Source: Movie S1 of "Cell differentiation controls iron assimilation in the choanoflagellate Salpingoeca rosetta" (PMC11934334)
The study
The authors compare cell types of this marine microeukaryote, which feeds on bacteria, growing them with different iron sources and editing an iron reductase gene. Thecates are the cell type that attaches to surfaces; like the other types, they have an apical flagellum encircled by a collar of microvilli.

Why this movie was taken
It is part of the basic description of how thecates interact with insoluble iron. Wild-type thecates (strain PRA-390) in glass-bottomed dishes were given ferric colloids with embedded rhodamine-labelled dextran. Grayscale is brightfield; magenta is the colloid fluorescence. Widefield, 60x water objective, one image every 4 s. Four different cells are shown, apparently one after another, with the printed clock (seconds) probably restarting for each. Cells 1 to 3 are seen from the side, collar up and basal end down; cell 4 is seen from the top of the collar. Scale bar 5 µm.

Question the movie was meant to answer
What happens between thecates and ferric colloid particles in the surrounding medium, and where do the particles go over time?

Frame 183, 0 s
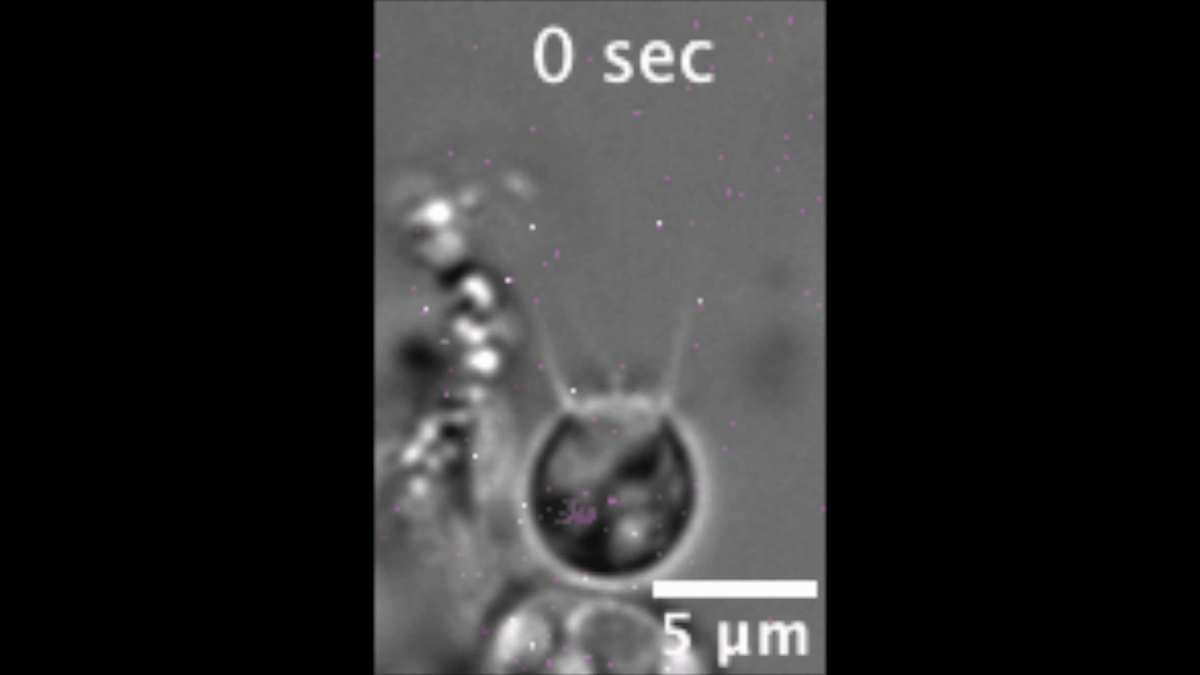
The thecate is a single cell about 5 µm across, sitting with its collar of microvilli open to the medium, the posture in which a choanoflagellate feeds. The collar walls flare from the apical rim, and a short stub between them is probably the base of the flagellum, whose beating shaft is too fast and thin to resolve here. In choanoflagellates generally, that beat drives water away from the cell, drawing fluid in between the microvilli; bacteria lodge on the collar's outer surface, move to its base, and are engulfed into food vacuoles. The experiment asks whether the same machinery handles insoluble iron, with rhodamine-dextran reporting where the ferric colloid goes.

At this moment the collar carries no distinct colloid particle; the scattered single-pixel specks inside and outside the cell are best read as camera noise. A faint, clustered rhodamine signal does lie in the basal half of the cell, among rounded bodies that are probably food vacuoles. It may be colloid swallowed before filming, though autofluorescence of vacuole contents is possible. The refractile clump beside the cell has no matching rhodamine signal, so it is more likely bacteria or debris than labelled colloid. A single frame cannot show whether the cell is currently capturing anything.

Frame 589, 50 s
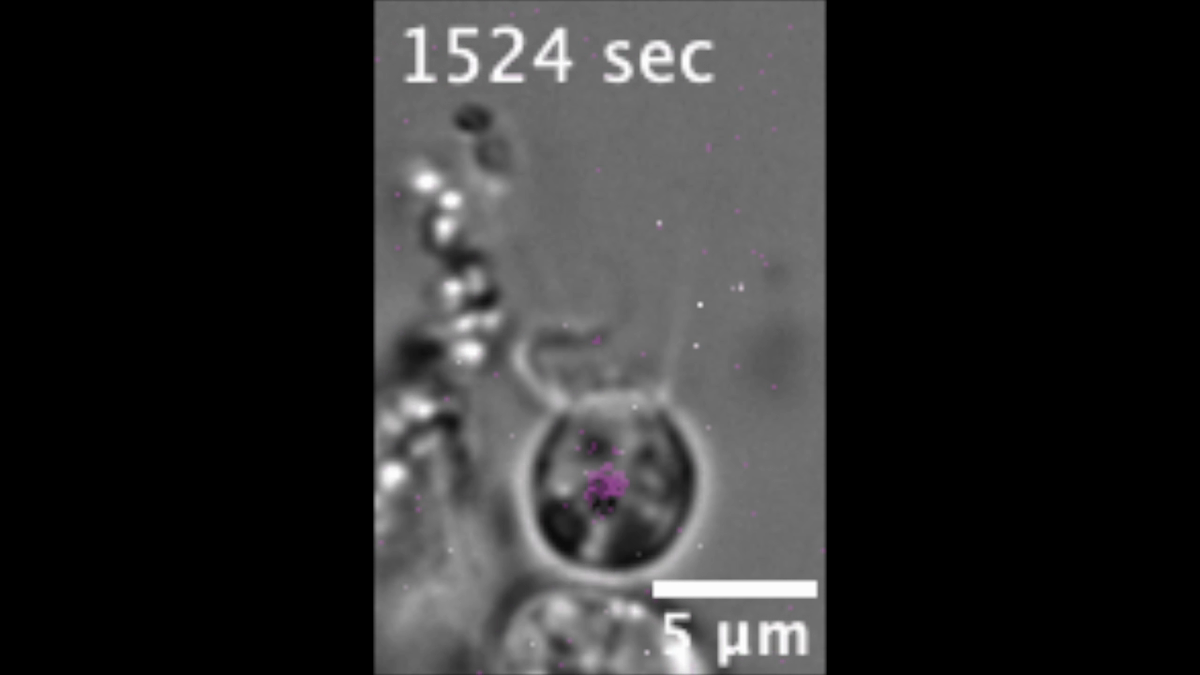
The thecate captures a ferric colloid on its collar, holds it for about 11 minutes, then engulfs it within about 45 s. The particle arrives between 404 and 428 s on the outer face of one collar wall and creeps roughly 1 µm toward the base by 1100 s, which fits transport down the microvilli. At 1120 s it has dropped about 0.6 µm, into the shoulder just below the collar, interrupting the dark cell edge while the cell's bright outline passes around it: membrane is closing over it. At 1144 s the shoulder is whole again, nothing labelled has moved off outside, and faint rhodamine lies deeper in the cell. This is phagocytosis at the collar base, with the final closure falling between frames.

The internal signal then appears near the basal end at 1188-1212 s, dips, and from about 1345 s is more than twenty times its level before capture. It sits beside a dark body, probably the new food vacuole, and the dips fit movement through focus.

Unlabelled items come to the collar too. A bright bead beside it at 48 s becomes a finger on its base until about 290 s and is gone by about 310 s, so it is probably a bacterium that was captured and perhaps eaten. The curved process on the opposite side from about 1430 s could be another bacterium or a cell extension.

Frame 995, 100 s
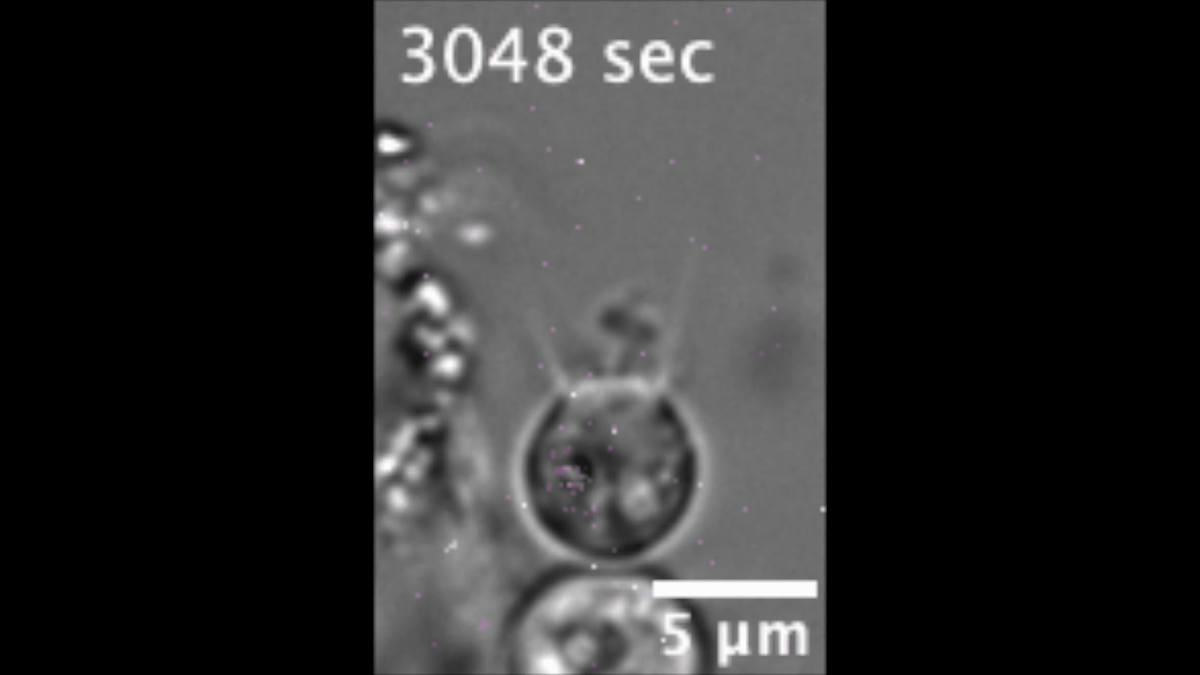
The thecate keeps the engulfed colloid inside and shifts it around the cytoplasm. The rhodamine cluster is mid-cell at 1772 s, near the basal end at 2016 s, against one flank by 2288 s and faintly toward the opposite flank now. It usually overlaps or borders a dark rounded body, probably the food vacuole, carried by cytoskeletal transport or cytoplasmic flow. In electron microscopy of S. rosetta, food vacuoles lie mainly in the basal half of the cell (PMC6481868).

The signal stays strong until about 2170 s, apart from one brief near-disappearance around 2090 s that recovers within about 25 s, too fast for anything but movement through focus. It then declines, is at background from about 2370 to 3030 s, and returns only weakly. A vacuole lying at another depth would explain the return; bleaching or dispersal of the dextran could add to the loss, and unseen egestion of part of it is possible. No labelled particle is seen leaving.

From about 2180 s an unlabelled bead sits at the collar rim; it becomes a rod about 2.5 µm long by 2860 s, shortens at about 3000 s and is gone by 3020 s. It is probably a captured bacterium being drawn in, though a retracting pseudopod is possible. A second, dark rod hangs between the collar walls from about 2950 s.

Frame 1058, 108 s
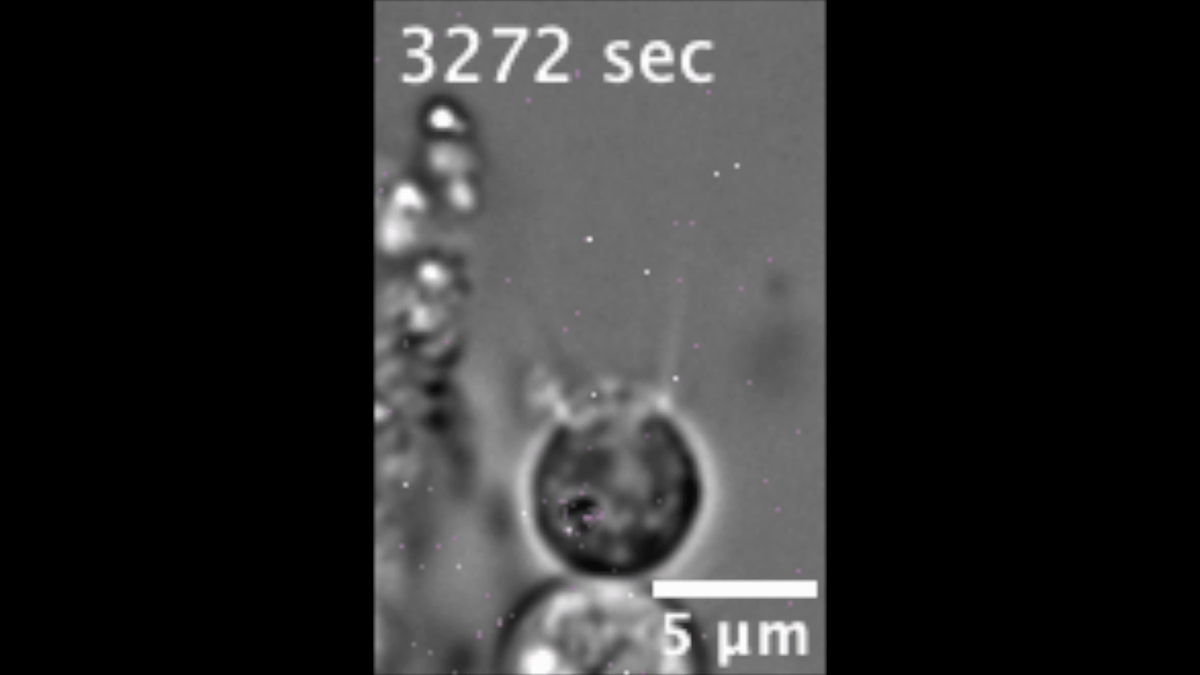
The thecate appears to draw in a second item, probably a bacterium, while holding its earlier colloid. A dark, rod-like body without distinct rhodamine lies between the collar walls, beside the flagellar stub. It turns upright by 3160 s, sits shorter and against the apical surface by 3204-3228 s, and is gone at 3272 s, when the apical rim looks ruffled and a process projects from one collar base. That sequence fits delivery down the near or far face of the collar, then engulfment by membrane extensions within minutes. No entry is seen, though, and the cell's shift at 3272 s means tilt, defocus or escape could also remove the rod.

The rhodamine stays with one dark body on the same flank, settling slightly basally. This persistent overlap strengthens its identification as a colloid-containing food vacuole. Signal rises at 3072 and 3228 s and dims between, so it shows no steady loss, and no labelled particle is seen leaving. Feeding thus seems to continue while the colloid is retained.

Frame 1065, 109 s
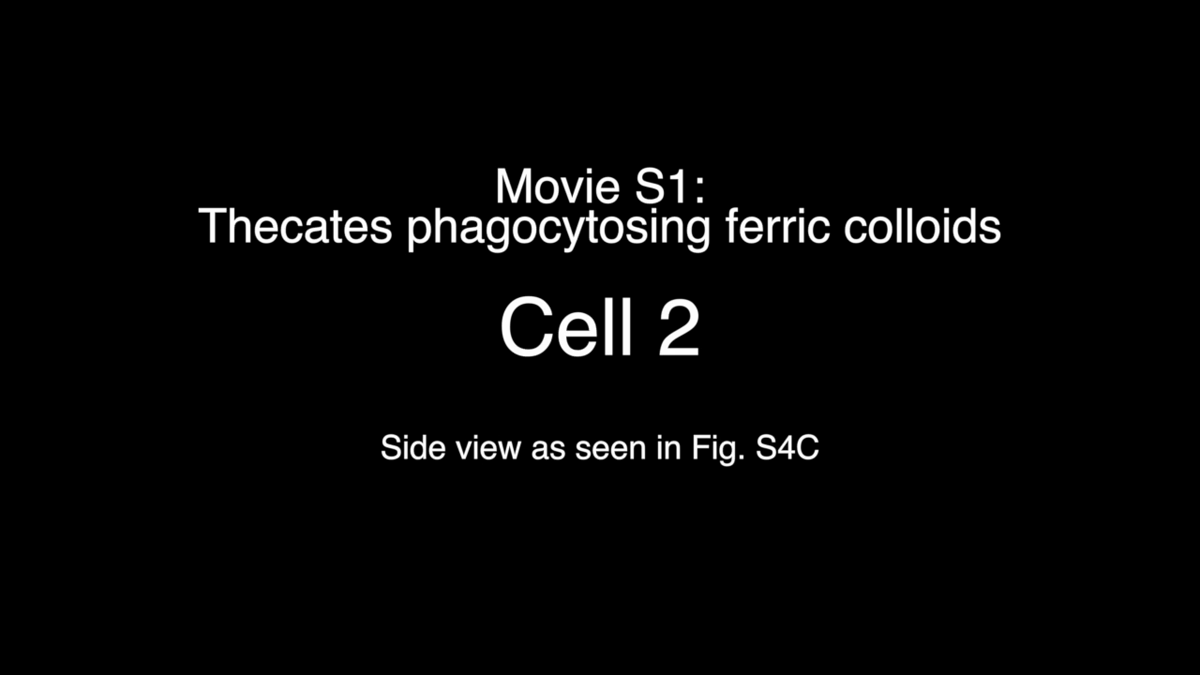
The first thecate's record ends with the colloid apparently still inside it: at 3272 s weak rhodamine lies around a dark body low on one flank, probably a food vacuole. That is about 36 minutes after the particle went in at the collar base, and no labelled particle has been seen leaving the cell. This suggests slow processing of the ferric colloid rather than quick rejection, although rhodamine reports the dextran and cannot show whether iron has been dissolved or absorbed.

The movie now moves to a second thecate, also in side view, and no cell is visible on this title card. The card names the process as phagocytosis, and cell 1 supports that: one particle was followed from the collar into the shoulder, and rhodamine then rose inside. Cell 2 is an independent test of whether the route, the long hold and the fast entry repeat.

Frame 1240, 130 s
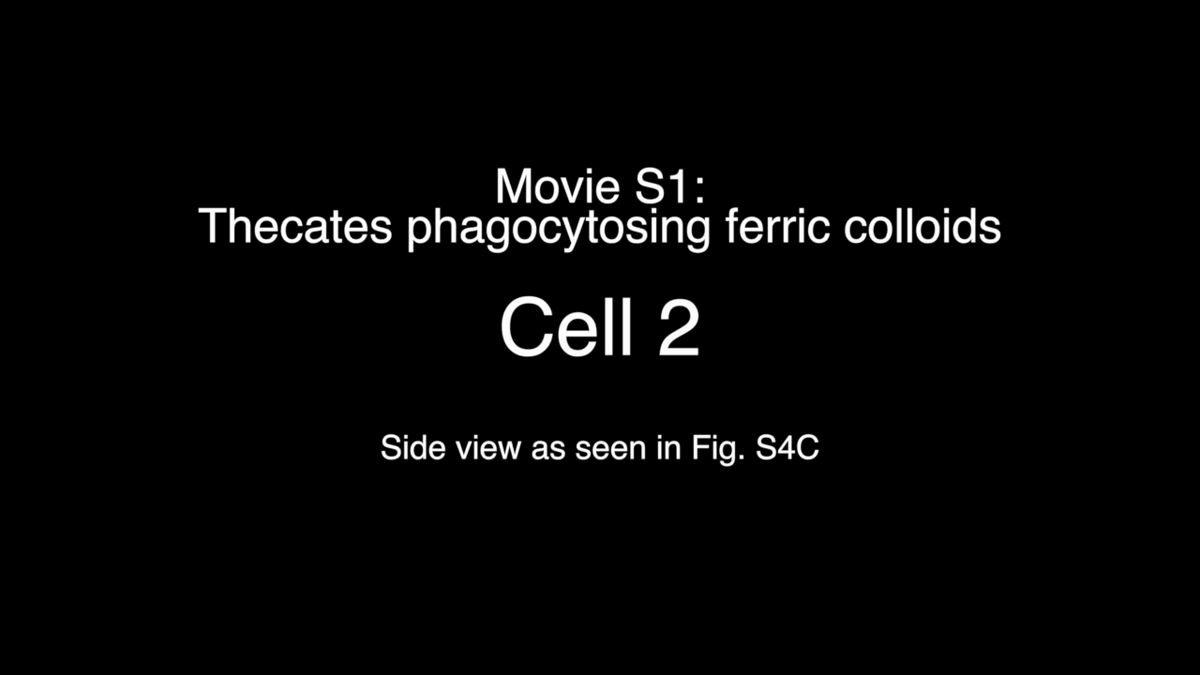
No thecate is in view during this interval: the title card for cell 2 is unchanged, so it adds no evidence about capture, uptake or the fate of the ferric colloid. These 21 seconds of playback are also not time in a cell's life, so they do not extend the period over which cell 1 was seen to retain its rhodamine signal.

The case therefore stands where cell 1 left it: capture on the collar, entry at the collar base and a later rhodamine signal inside were all seen, once each. When cell 2 appears, its first frame will matter most, because any rhodamine already inside the cell must be told apart from colloid taken up during filming.

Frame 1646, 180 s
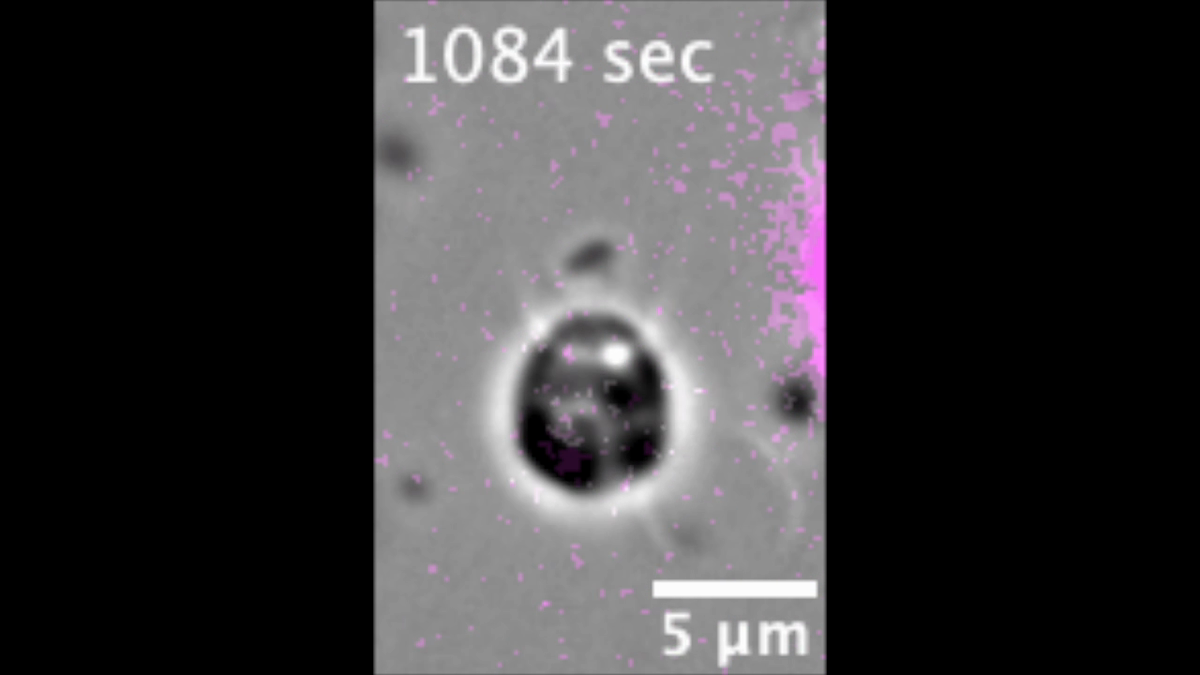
The second thecate captures a ferric colloid, holds it for about 14 minutes and engulfs it whole in under a minute. A diffuse labelled mass approaches one collar wall at 156-188 s and is a compact particle by 220 s, about 2 µm long. It edges in until it touches the apical shoulder, and it is still outside at 1020 s. At 1036 s it tilts and breaks through the cell outline, at 1052 s it lies just inside the flank as a very dark body that makes the outline bulge, and by 1068-1084 s this body has moved about 2.5 µm toward the base. This is phagocytosis at the collar base, followed by rapid transport of the new vacuole to the basal region.

Once inside, the colloid reads as a dense dark body with only dim rhodamine, so a very dark vacuole can mark swallowed colloid even when fluorescence is weak. Some faint internal rhodamine was present from the start.

The bright body between particle and shoulder at 156-412 s is gone by 476 s; it may be a bacterium taken in first or an extension withdrawing. The bright subapical body was already there before entry, so it is not the colloid's vacuole. The dark rod above the apex appears at 1004 s while the particle is still on the collar, so it is a separate item, probably a bacterium. The large colloid aggregate passing nearby stays outside.

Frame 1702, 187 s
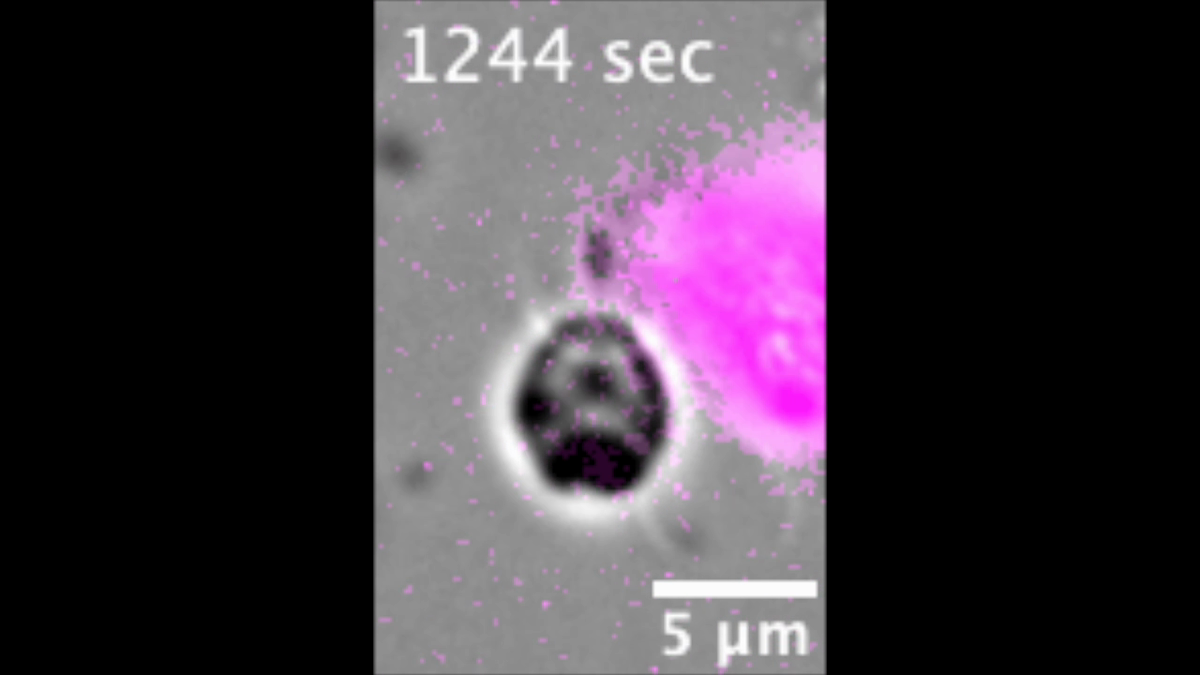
The second thecate settles its newly engulfed colloid at the base while a ferric aggregate at least as large as itself arrives beside the collar. The dark mass that entered at the shoulder now occupies the basal end and shifts toward the midline by 1244 s. The cell holds about twice as much very dark material as before entry, and basal rhodamine begins to rise above its earlier level. Some of that rise could be glow from the neighbouring aggregate, but its confinement to the dark body fits colloid in a food vacuole.

Much of the aggregate's approach happens between 1148 and 1164 s; it then lingers along the apical shoulder and flank. The feeding current may draw it in, though drift is possible, and out-of-focus glow makes true contact uncertain. A mass this size probably cannot be engulfed whole, but it could shed particles small enough to capture; none is seen detaching.

The rod above the apex swings upright but stays at about the same height, as a bacterium held by the collar or stirred by the flagellum might, and it has no rhodamine until the aggregate's glow reaches it. The bright subapical body disappears by 1244 s, perhaps moving out of focus.

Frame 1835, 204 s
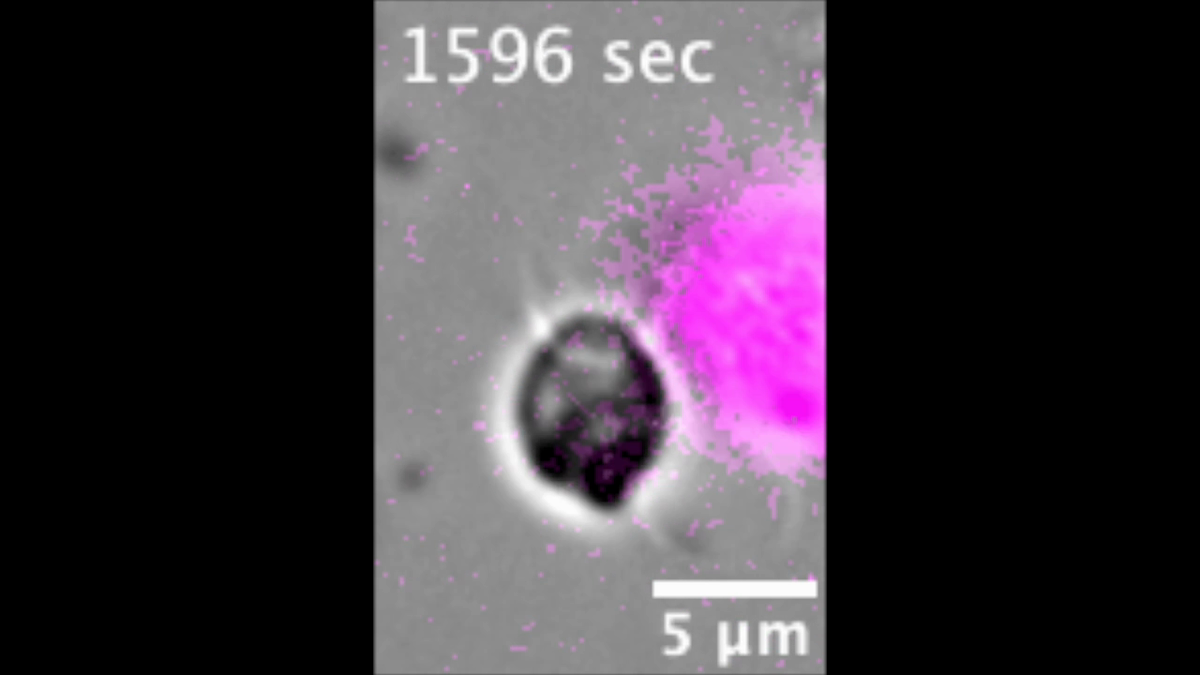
The second thecate keeps its swallowed colloid at the base and its collar up beside the ferric aggregate, which it does not hold on to. The aggregate sharpens into granules at 1260-1356 s, blurs by 1420 s, swings up past the collar by 1484 s, is well away from the cell at 1548-1564 s and is back beside the flank at 1580-1596 s. This to-and-fro suggests a loosely tethered or free mass stirred by flow.

Rhodamine over the whole cell surges at 1436-1468 s and drops sharply when the aggregate moves off at 1484 s, so that surge is mostly glow. What remains is confined to the dark basal body: with the aggregate farthest away at 1548-1564 s, basal rhodamine is still about three times its level before the particle went in. This is the cleanest sign in cell 2 that labelled colloid is retained. The dark contents shift as the cell's base changes from notched to tapered, consistent with a bulky vacuole moving or with slight tilting.

The rod above the apex fades at about the same height and is gone by 1308 s; capture, escape or defocus would all fit. No fragment is seen crossing from aggregate to cell.

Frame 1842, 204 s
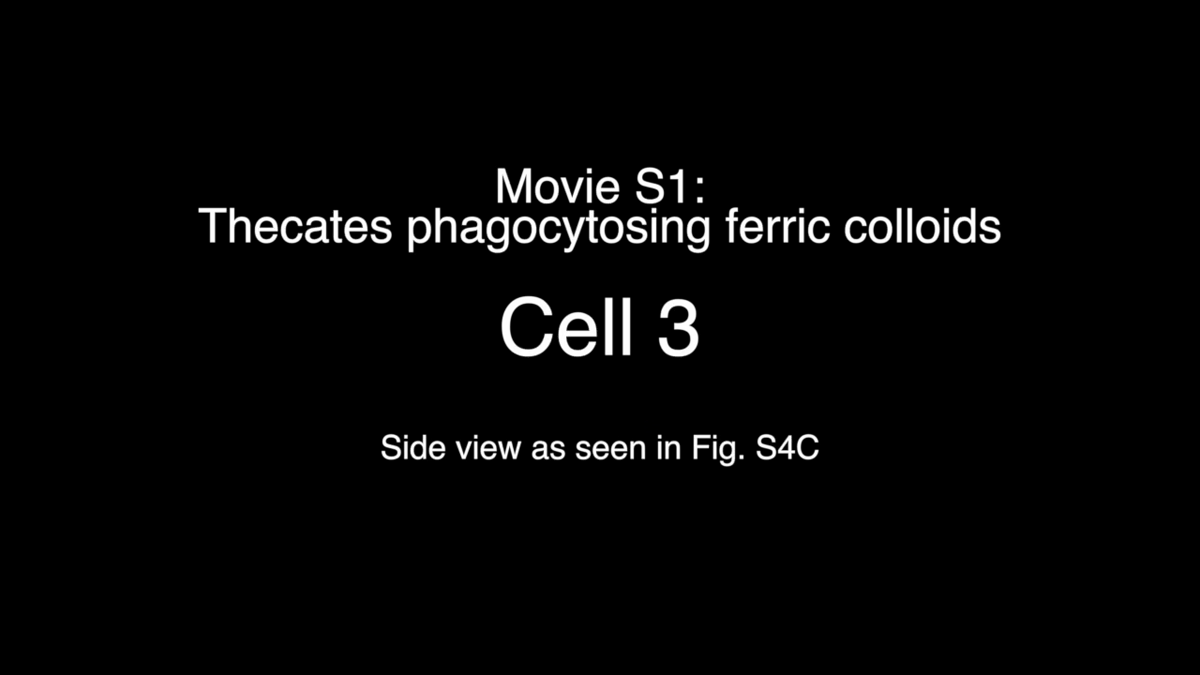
The second thecate's record ends with one colloid inside it and most of the nearby ferric colloid still outside. At 1596 s the aggregate, at least as large as the cell, lies beside the flank, while rhodamine overlies the dark bodies in the basal half, probably food vacuoles. Over more than 26 minutes the cell swallowed one particle about 2 µm long but took no visible piece from the aggregate. This is consistent with a size limit on what the collar and its phagocytic extensions can handle, though one cell cannot establish that. Cell 2 therefore repeats cell 1's sequence of collar capture, long hold, quick entry at the shoulder and movement of the colloid to the base, about nine minutes of which were followed after entry.

The movie now changes to a third thecate, also in side view, with no cell yet visible. A cell with little internal rhodamine at the start would give a clearer test of how much signal an uptake event adds.

